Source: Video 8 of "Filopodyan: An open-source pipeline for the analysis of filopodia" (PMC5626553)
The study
The authors built Filopodyan, a Fiji and R tool that outlines and tracks filopodia in time-lapse images and measures fluorescence in them. They use it to study the actin regulators ENA and VASP in growth cones of cultured Xenopus laevis retinal ganglion cell axons.

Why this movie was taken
It is an example for measuring tip fluorescence and tip movement together in single filopodia. The neuron expresses mNeonGreen-ENA (fluorescently labelled ENA) and GAP-RFP (membrane marker used for outlining); the colours appear to be green for ENA and red for membrane, though no colour key is given for this movie. Software overlays: magenta, growth cone body; cyan, filopodium; yellow-orange, base; green, tip. Numbers appear to be filopodium track labels. Single plane, HILO illumination, 2 s per frame, clock 00:00 to 04:00 (min:s). The scale bar is probably 1 µm, as in the matching figure, but is not stated for the movie.

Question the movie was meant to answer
How, if at all, does the amount of ENA at a filopodium tip relate to the tip's movement over time?

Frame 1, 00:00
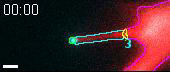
A retinal ganglion cell axon explores its surroundings with a growth cone, and here that growth cone has one straight filopodium extended from its edge, already established when filming begins. The GAP-RFP membrane marker fills the thick growth cone body brightly and the thin filopodium only faintly, as expected for a slender membrane tube. From other work, such a protrusion is held out by a bundle of parallel actin filaments whose fast-growing ends face the tip. The tip advances when filaments add subunits there faster than retrograde flow carries the bundle back toward the growth cone, and it stalls or withdraws when that balance reverses. ENA binds near those growing ends, speeds elongation and shields them from capping proteins, so more ENA at the tip might be expected to favour extension.

The experiment tests that link by following mNeonGreen-ENA and tip movement together in one filopodium. The protrusion now reaches about 3.5 scale bars from its base, probably near 3.5 µm. A compact bright spot at its end fits ENA concentrated in the tip complex, with little along the shaft, though the tip outline overlaps the spot and inflates its apparent brightness. One frame cannot show whether the tip is growing, paused or retracting.

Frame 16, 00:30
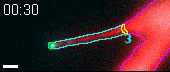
The filopodium is extending: its tip advances about 1.4 scale bars (probably 1.4 µm) in 30 s, fastest in the first 10 s and then more slowly. The likely driver is actin assembly at the tip outpacing retrograde flow, though flow is not imaged here. mNeonGreen-ENA stays concentrated at the moving tip, consistent with a complex that keeps associating with growing filament ends; it sits near the top of the display range, so changes in its amount cannot be judged.

A second, fainter ENA spot travels along the shaft. It appears just outside the base at 00:10 and runs about 1.7 bars tipward by 00:20, near 0.17 bars per second and faster than the tip, then is lost about 1.7 bars short of it. Motion toward the tip, against the expected flow, suggests delivery by a motor: myosin X walks along filopodia (PMC5346999) and VASP is a proposed cargo (PMC10022686). By 00:30 a faint patch sits just over one bar behind the tip, possibly where it stopped.

Between 4 and 10 s the growth cone edge and filopodial base move forward with the tip, so part of the fast phase may be carriage or veil spreading. The edge then falls back, lengthening the filopodium to about 4.9 bars. Tip displacement is therefore the better comparison with ENA.

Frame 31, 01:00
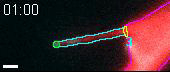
The filopodium has switched from extension to slow, uneven withdrawal: its tip falls back about 0.25 scale bars by 00:44, briefly recovers some ground, then ends about 0.3 bars behind its 00:30 position. Actin assembly at the tip probably no longer keeps pace with retrograde flow.

The mNeonGreen-ENA spot stays bright through the early withdrawal, wavers from about 00:40, drops at about 00:48 and is weakest by 00:58. That direction fits less ENA accompanying poorer growth, but the loss lags the stall by 10 to 20 s, so it need not have caused it. The growth cone's ENA signal does not fall, so bleaching is unlikely; ENA may be leaving filament ends, or the tip may be tilting out of the illuminated plane. The shaft patch about one bar behind the tip brightens as the tip dims, so some ENA may be collecting there.

The growth cone edge retreats until 00:44, so the filopodium lengthens slightly even as its tip withdraws. The edge then advances, filling the notch beside the base and shortening the filopodium to about 4.6 bars. ENA gathers just behind the base from about 00:50, brightest at 00:54, then lines the advancing edge by 00:58 to 01:00, where it may promote lamellipodial actin growth.

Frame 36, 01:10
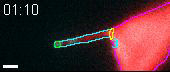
The growth cone, not the filopodium, is doing most of the moving: its front spreads along the shaft by about 0.9 scale bars, mostly between 01:02 and 01:08, then pauses. This fits a burst of lamellipodial actin growth. The membrane swallows the proximal shaft, shortening the free filopodium from about 4.6 to 3.6 bars although its tip barely moves. The tip holds nearly still until about 01:08, then may slip back slightly, so assembly there probably about balances retrograde flow.

ENA stays dim at the tip, so weak ENA here accompanies a near-pause rather than fast withdrawal. ENA continues to line the advancing growth cone edge, brightest just inside the base at 01:06 to 01:08 and weaker at 01:10 as the advance pauses; in other cells VASP at the lamellipodial tip increases with protrusion rate (PMC7239657). The faint shaft patch stays in place and dims only slightly, giving no clear sign that retrograde flow is carrying it rearward.

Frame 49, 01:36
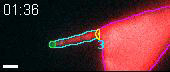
The filopodium has resumed slow extension while the growth cone advances behind it in a second burst. The tip gains about 0.3 scale bars, more than half of it by 01:18, so actin assembly there probably again slightly outpaces retrograde flow. The base moves about 0.95 bars forward, mainly between 01:14 and 01:24, then creeps, probably as lamellipodial actin pushes membrane along the shaft. The free filopodium therefore shortens from about 3.6 to 3.0 bars despite its advancing tip.

Tip ENA remains weak throughout. It is dimmest at about 01:30 to 01:34, when the tip is still creeping forward, and recovers only slightly by 01:36, so strong ENA enrichment is not evidently required for slow growth.

The shaft patch stays about one bar behind the tip and bright until about 01:30, then becomes indistinct by 01:34 to 01:36. Bright spots just inside the advancing edge at 01:18 and 01:32 are probably short-lived ENA clusters; the latter is gone by 01:36.

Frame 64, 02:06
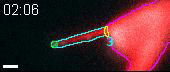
The growth cone has switched from advance to collapse around the filopodium, and the filopodium follows more weakly. Its tip gains about 0.2 scale bars by 01:46, then falls back about 0.3, so assembly there probably again loses to retrograde flow. The base jumps forward about 0.7 bars between 01:40 and 01:46 while the flank below it already retreats, leaving a tapered membrane sleeve along the shaft. That jump may be veil spreading, or thickened shaft being outlined as growth cone. Sleeve and flank then withdraw steadily, carrying the base back about 1.4 bars and exposing the shaft: free length falls from 3.0 to about 2.4 bars, then reaches 3.6 although the tip is retracting. Actomyosin contraction or weakened adhesion could drive this.

Tip ENA does not drop during withdrawal; it brightens modestly around 02:00 to 02:04 while the tip is still falling back, and eases again by 02:06. Withdrawal and low ENA therefore do not track simply here. A pale patch forming just behind the base at 02:06 stands out in the ENA signal and may be ENA gathering there, though thicker cytoplasm could contribute.

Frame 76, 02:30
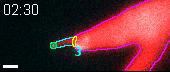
The growth cone has reversed from collapse to its strongest advance so far, and it engulfs most of the free filopodium. A membrane bulge first swells beside the base, deepening the notch behind it by 02:10. The front then runs along the shaft from about 02:14 at a fairly steady 0.13 bars per second, carrying the base about 2.1 bars and cutting free length from 3.6 to about 1.4. Lamellipodial actin growth, perhaps guided by the filopodial bundle, is the likely driver.

The pale patch now looks more like ENA than thick cytoplasm: it brightens beside the base at 02:08 to 02:10, before the base advances, narrows into a rim along the front by 02:14 to 02:16, sharpens at the leading corner by 02:20 to 02:22, and travels with the front to 02:30. ENA may be promoting this protrusion.

The tip slips back about 0.1 bars by 02:12, pauses until 02:26, then gains about 0.15 by 02:30. Its ENA stays low and nearly level through the pause and begins to brighten only at about 02:28 to 02:30, together with that step. The two changes fit ENA accompanying growth, but their order cannot be read here.

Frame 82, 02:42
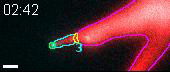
The growth cone's advance peaks and then reverses, while the filopodium tip stays almost anchored. The front runs another 0.5 bars or so along the shaft by 02:34, leaving about 0.8 bars free, then withdraws about 0.65 bars and re-exposes the filopodium to about 1.6. The lower flank also retreats and the notch deepens, while the opposite flank farther back bulges outward, so the arm narrows and shifts sideways rather than simply shrinking. Local protrusion has probably given way to retraction, through contraction or lost adhesion.

The bright front rim is lost by 02:34, just as the advance ends, consistent with ENA leaving a stalled edge. A second pale patch stays in place as the edge passes and returns, and may be ENA or thicker cytoplasm.

Tip ENA climbs throughout the first 8 s, most steeply from 02:34 to 02:38, and then stays high, yet the tip gains at most about 0.1 bars, at 02:42. ENA gain therefore does not bring immediate fast growth, though it could precede it.

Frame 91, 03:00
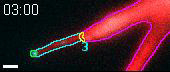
The filopodium has broken out of its near-anchored state into its clearest sustained extension since the opening phase, even as the growth cone withdraws behind it. Its tip gains about 1.35 scale bars, starting slowly around 02:44, fastest at about 0.1 bars per second from 02:48 to 02:54, then easing by 03:00. Because the base simultaneously slips back about 0.4 bars, this advance cannot be passive carriage by the growth cone; actin assembly at the tip probably now outpaces retrograde flow. Free length doubles from 1.6 to about 3.3 bars.

Tip ENA is already at its highest at 02:44 to 02:48, before peak speed, and begins to decline from about 02:52, while the tip is still advancing fast. Following the climb up to 02:38, this favours ENA gain preceding extension by several seconds, and a decline that does not at once stop growth, though this is one episode read beneath an outline.

The pale patch behind the base fades by 02:52, while the notch deepens and the arm tapers, so the growth cone's retraction continues. A faint patch about two bars behind the tip at 03:00 may be shaft ENA.

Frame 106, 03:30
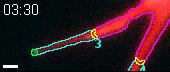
The filopodium completes its extension and then retracts, and tip ENA wanes ahead of the switch. The tip gains another 0.9 scale bars by 03:16, still near 0.07 bars per second until about 03:12, then loses about as much by 03:30 at a similar rate, so retrograde flow or contraction probably now exceeds assembly. Tip ENA is still bright at 03:04 to 03:06, clearly weaker by 03:10 while the tip is advancing well, and dim through most of the retraction. This continues the decline seen from 02:52. Because it comes before growth stops, ENA loss may contribute to the switch, though a tip leaving the illuminated plane could also dim it.

The base holds until about 03:24, so the early retraction is the filopodium's own; then it withdraws about 0.7 bars. The growth cone arm empties rearward: its pale swelling slides back into the main body by 03:24, and a smaller bulge follows, with a pinch behind it, suggesting contraction or lost adhesion. The shaft patch stays nearly fixed while the tip advances and fades by 03:20.

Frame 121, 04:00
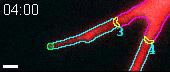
The filopodium keeps retracting, then nearly stalls, while the growth cone arm behind it empties and thins into a shaft. The tip falls back about 1.1 scale bars in all, roughly half of it between 03:40 and 03:44. It then barely moves along its axis, so assembly there probably comes close to balancing rearward pull again.

The arm's bulge slides into the main body by 03:44, leaving a thin stalk, consistent with continued contraction or lost adhesion. The tracked base swings back, forward and back, probably because the thinning stalk is classed alternately as growth cone and filopodium; free length is therefore unreliable here. A small swelling on the shaft stays in place and sharpens into a bead by 03:56, perhaps membrane held at a local adhesion.

Tip ENA stays weak as withdrawal continues. It may recover slightly around 03:44 to 03:50 as the tip slows, but the outline leaves this uncertain. Overall, strong ENA accompanied the longest extensions, yet the link was loose, and one filopodium cannot establish cause.

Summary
A filopodium's tip moves according to the balance between actin assembly at its end and rearward pull from retrograde flow or contraction. ENA, known from other work to aid filament elongation, sits at the tip. Neither actin nor flow was imaged.

The tip advanced quickly at first (00:00–00:30), slipped back by 01:00, then stayed within about half a scale bar until 02:42. It next made its longest extension, over two bars by 03:16, lost most of it by 03:46, and nearly stalled. It ended about 1.4 bars ahead of its start.

The growth cone moved largely independently. Its front spread along the shaft in bursts (01:02–01:24), withdrew by 02:06, and surged forward about 2.6 bars by 02:34, covering much of the filopodium. It then retreated, and its arm emptied into a thin stalk by 04:00. These movements probably reflect lamellipodial actin growth followed by contraction or lost adhesion. Free length therefore misreports tip behaviour, and tip displacement is the better measure.

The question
Partly. More tip ENA generally accompanied extension, but loosely: over the whole movie, tip signal and tip speed correlate moderately (about 0.6). ENA was bright throughout early fast growth. It climbed from 02:30 to 02:38, before extension began at about 02:42 and peaked at 02:48–02:54. It then declined from about 02:52 while the tip still advanced, was clearly weaker by 03:10, and was dim through most of the retraction. In this episode both gain and loss of ENA came before the matching change in movement. Related work reports that ENA or VASP arrival precedes protrusion in a subset of filopodia (PMC11006392).

Against a strict link, ENA stayed bright early in the first withdrawal, dropping only at about 00:48, after the tip had stalled. Slow growth at 01:10–01:36 occurred with weak ENA, and ENA brightened slightly during retraction at 02:00–02:04. The tip outline, display saturation, single imaging plane and single filopodium limit measurement and rule out any conclusion about cause.

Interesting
ENA-like signal lined the growth cone's advancing edge at 00:58–01:08 and again from 02:14, travelled with its strongest advance and disappeared by 02:34 as the advance ended. ENA may support veil spreading along a filopodium. Confidence is moderate, because thick cytoplasm could contribute. Ratio imaging against a cytosolic marker, then acute ENA relocalisation, would test this.

A faint ENA spot ran tipward along the shaft at about 0.17 bars per second (00:10–00:20), and a patch then sat fixed about one bar behind the tip until 01:30. ENA may be delivered by a motor such as myosin X and held at a local site. The motion is clear over six frames; the motor is a guess. Two-colour imaging with myosin X, and with paxillin or vinculin for adhesions, would help.

Broad growth cone membrane became slender processes: the arm thinned, and by 04:00 the lower process was also tracked as a filopodium (label 4). Retraction may leave thin processes behind, without new outgrowth. The thinning is clear, but whether they become true filopodia is uncertain. Imaging actin bundles and fascin, with myosin II inhibition, would test this.

